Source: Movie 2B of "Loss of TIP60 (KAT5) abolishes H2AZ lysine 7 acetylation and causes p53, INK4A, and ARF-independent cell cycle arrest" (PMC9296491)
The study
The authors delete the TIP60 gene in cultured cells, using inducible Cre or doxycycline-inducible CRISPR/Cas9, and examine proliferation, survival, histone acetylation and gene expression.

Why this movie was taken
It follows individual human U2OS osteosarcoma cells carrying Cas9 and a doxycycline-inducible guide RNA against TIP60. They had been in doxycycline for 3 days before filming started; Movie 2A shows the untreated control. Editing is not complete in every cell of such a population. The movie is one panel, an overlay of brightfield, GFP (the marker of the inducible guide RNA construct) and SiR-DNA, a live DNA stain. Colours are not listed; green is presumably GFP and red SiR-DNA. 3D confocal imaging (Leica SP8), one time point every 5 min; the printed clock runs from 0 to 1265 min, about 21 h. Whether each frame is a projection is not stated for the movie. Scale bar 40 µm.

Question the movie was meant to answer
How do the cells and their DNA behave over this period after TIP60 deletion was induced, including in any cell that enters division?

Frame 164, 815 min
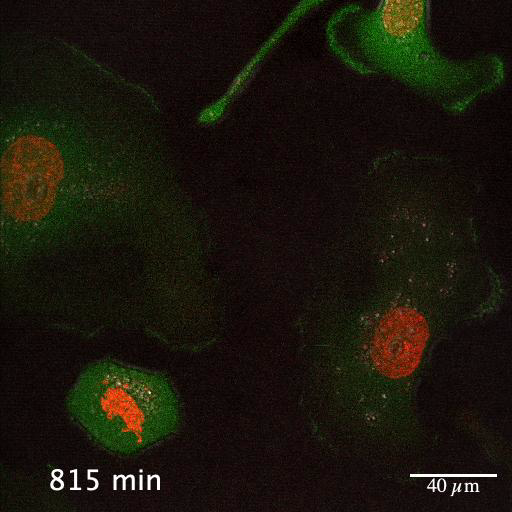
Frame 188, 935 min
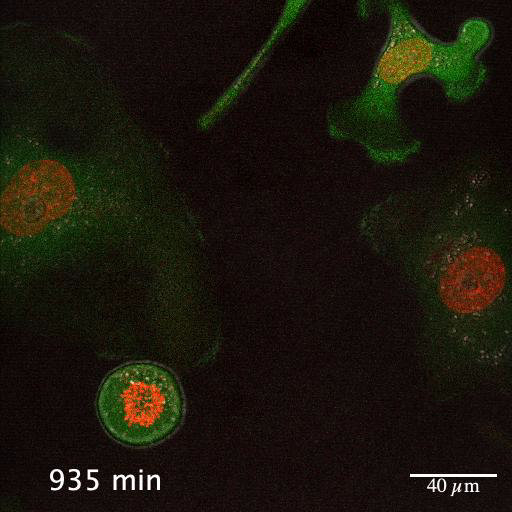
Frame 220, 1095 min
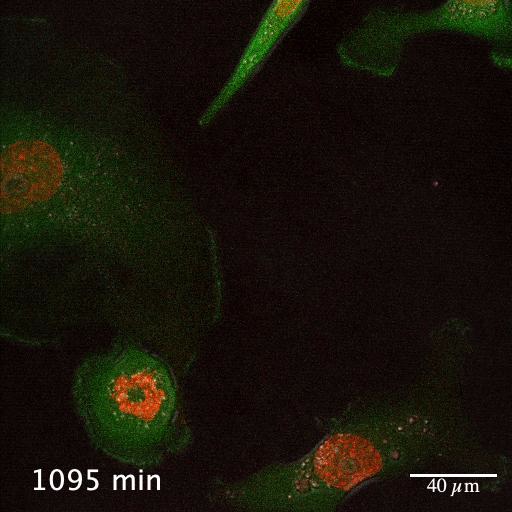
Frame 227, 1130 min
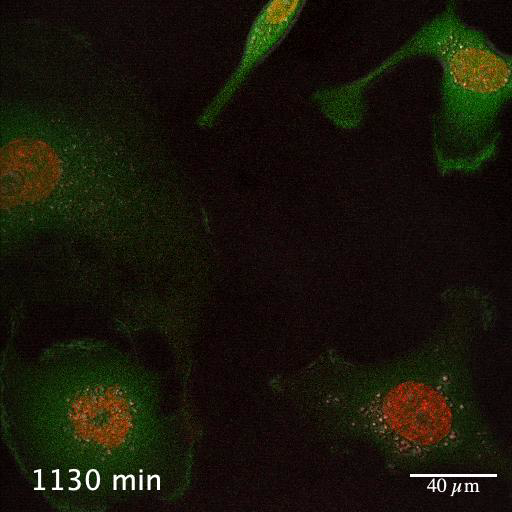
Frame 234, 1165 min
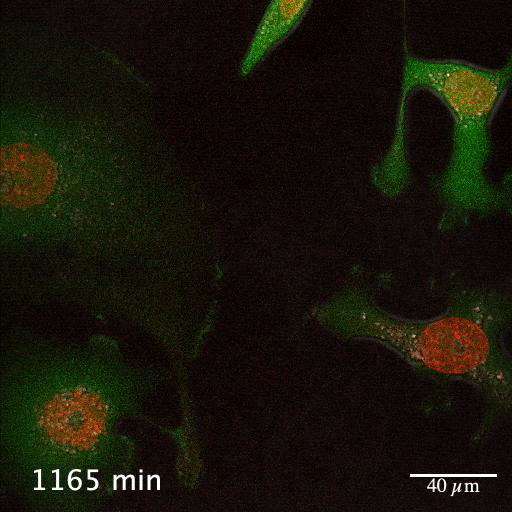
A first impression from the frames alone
About 4.5 h mitotic hold, then re-spreading as one undivided cell. Seen: chromosomes condense by 815 min and form a ring, then a rosette. The cell stays round through 1085 min, re-spreads from 1090 min, and ends with one chromatin mass and no furrow. Earlier notes report nine control mitoses reaching anaphase within 20–50 min. Established: slow cyclin B loss under an active checkpoint gives mitotic slippage and tetraploid cells. Inference: TIP60 loss may impair attachment or checkpoint resolution, for example through Aurora B. However, the cell was already abnormal at 0 min and its editing status is unknown.

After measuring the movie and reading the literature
Long mitosis, then exit without dividing
One large cell, filmed after TIP60 deletion was switched on, stayed in mitosis for about four and a half hours and then flattened out again with a single ring-shaped nucleus; the source paper already shows and describes what appears to be this same cell.

What could not be tested comes first. The movies carry no reporter of the spindle checkpoint, cyclin B, Aurora B or spindle poles, and this cell's TIP60 status is unknown. The mechanism in the first reading is therefore untested, and the claim concerns one cell: 1 of 1 mitosis in Movie 2B.

That one event is real. The large left cell condenses its chromosomes at 810-815 min, rounds up, holds a ring and then a rosette until about 1080 min, and spreads from 1090 min. The hold lasts about 265-275 min. Three hours later there is one ring-shaped nucleus, with no furrow and no second mass. A dividing control cell shows the halving this cell lacks. In Movie 2A, seven mitoses took about 15-30 min and an eighth, GFP-bright with misaligned chromosomes, at least 50 min; all eight divided.

The best description is exit from a long mitosis without division. Measurements against it: the summed signal fell 28% during the contraction at 1070-1080 min and was still low at 1130 min, and Movie 2A shows that a chromatid set can be missing from view. A brief vertical anaphase that rejoined is thus not excluded, though the single final nucleus argues against lasting separation. The signal is display-scaled and not a DNA measurement.

Cause is open. The nucleus was 1.5-2.3 times those of two control cells about to divide, though a neighbour as large stayed in interphase. SiR-DNA at 1 uM with verapamil is a documented hazard. The authors' population data make TIP60 loss plausible, at about 0.5 for this cell.

The source paper reports this directly: 4 h 45 min of condensation against 25 min, and 'ultimate failure to divide'. Fig. 2E appears to show this very cell, ring nucleus included, and the Discussion already offers Aurora B. The finding adds little.

Two small cautions remain. By eye, Fig. 2E's late time labels run about 30 min longer than the movie clock. And failure to form a metaphase plate is less secure than failure to divide: one control rosette, seen end-on for about 25 min, contracted and divided. A rosette in a section or projection cannot separate an end-on plate, a one-poled spindle and unaligned chromosomes; the original z-stack could.

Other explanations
1. Vertical anaphase with failed cytokinesis, sets rejoining: about 0.10. For: the contraction resembles the one control end-on anaphase (1247 to 813 px, sum 182k to 107k, 41% down). Against: in the control the segmented mass stayed low (92k) and a second nucleus reappeared beside the first; here signal was back to 264k by 1095 and no second mass appeared. Chromosome clustering at exit (established knowledge) would also contract it.
2. Vertical division with a daughter out of view: about 0.03. No second cell appears in 3 h.
Causes, which overlap:
3. Dye or light damage: main cause about 0.15, contributor more. The paper used 1 uM SiR-DNA and verapamil. PMC5962532: G2 delay at that dose; PMC10509460: severe anaphase bridges in U2OS but normal congression; PMC10620154: light prolongs mitosis in RPE1. Against: 8 of 8 timed control mitoses divided; but fields are not matched for cell size or GFP, and the slowest control is GFP-bright.
4. Pre-existing polyploidy or micronuclei: contributor about 0.4. The nucleus is 1.5-2.3 times two pre-mitotic controls and is budded with red specks at 0 min (supplied frames). Ploidy unmeasured; could itself follow TIP60 loss.
5. Unedited cell with a spontaneous failure: about 0.15; no genotype.

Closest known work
PMC9296491 (source; opened) is nearest: apparently the same cell, long hold, failure to divide, Aurora B idea. What is left as new: only the word slippage, the contraction/ring description, and two cautions about plate geometry and time labels.
PMC13672370 (opened): mitotic slippage giving single, deformed tetraploid nuclei without furrowing. Same outcome class; different trigger; deformed rather than ring nuclei in passages read.
PMC3149067 (opened): long metaphase hold, scattering, non-anaphase exit. Differs: at least 8 h and usually two or three chromatin masses.
PMC5962532, PMC10509460, PMC10620154 (opened): dye and light effects, as rivals.
PMC7098889, PMC6450912 (abstracts only): slippage under spindle poisons.
The TIP60-Aurora B paper cited by the authors was not found in the searches and not read.

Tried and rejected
- Automatic search for long control mitoses: a 22-frame hit was a bright interphase nucleus.
- Repeats in Movie 1C: 2-h frames cannot resolve the hold or DNA.
- DNA content from summed red: rejected as quantitative; it ranges from 201k to 352k in one undivided cell.
- Pixel registration of Fig. 2E to the movie: figure files are not in the sandbox.
- Large nucleus as a mark of this cell alone: rejected, a neighbour is as large and stays in interphase.
- Search for long tetraploid U2OS mitoses: no direct match.

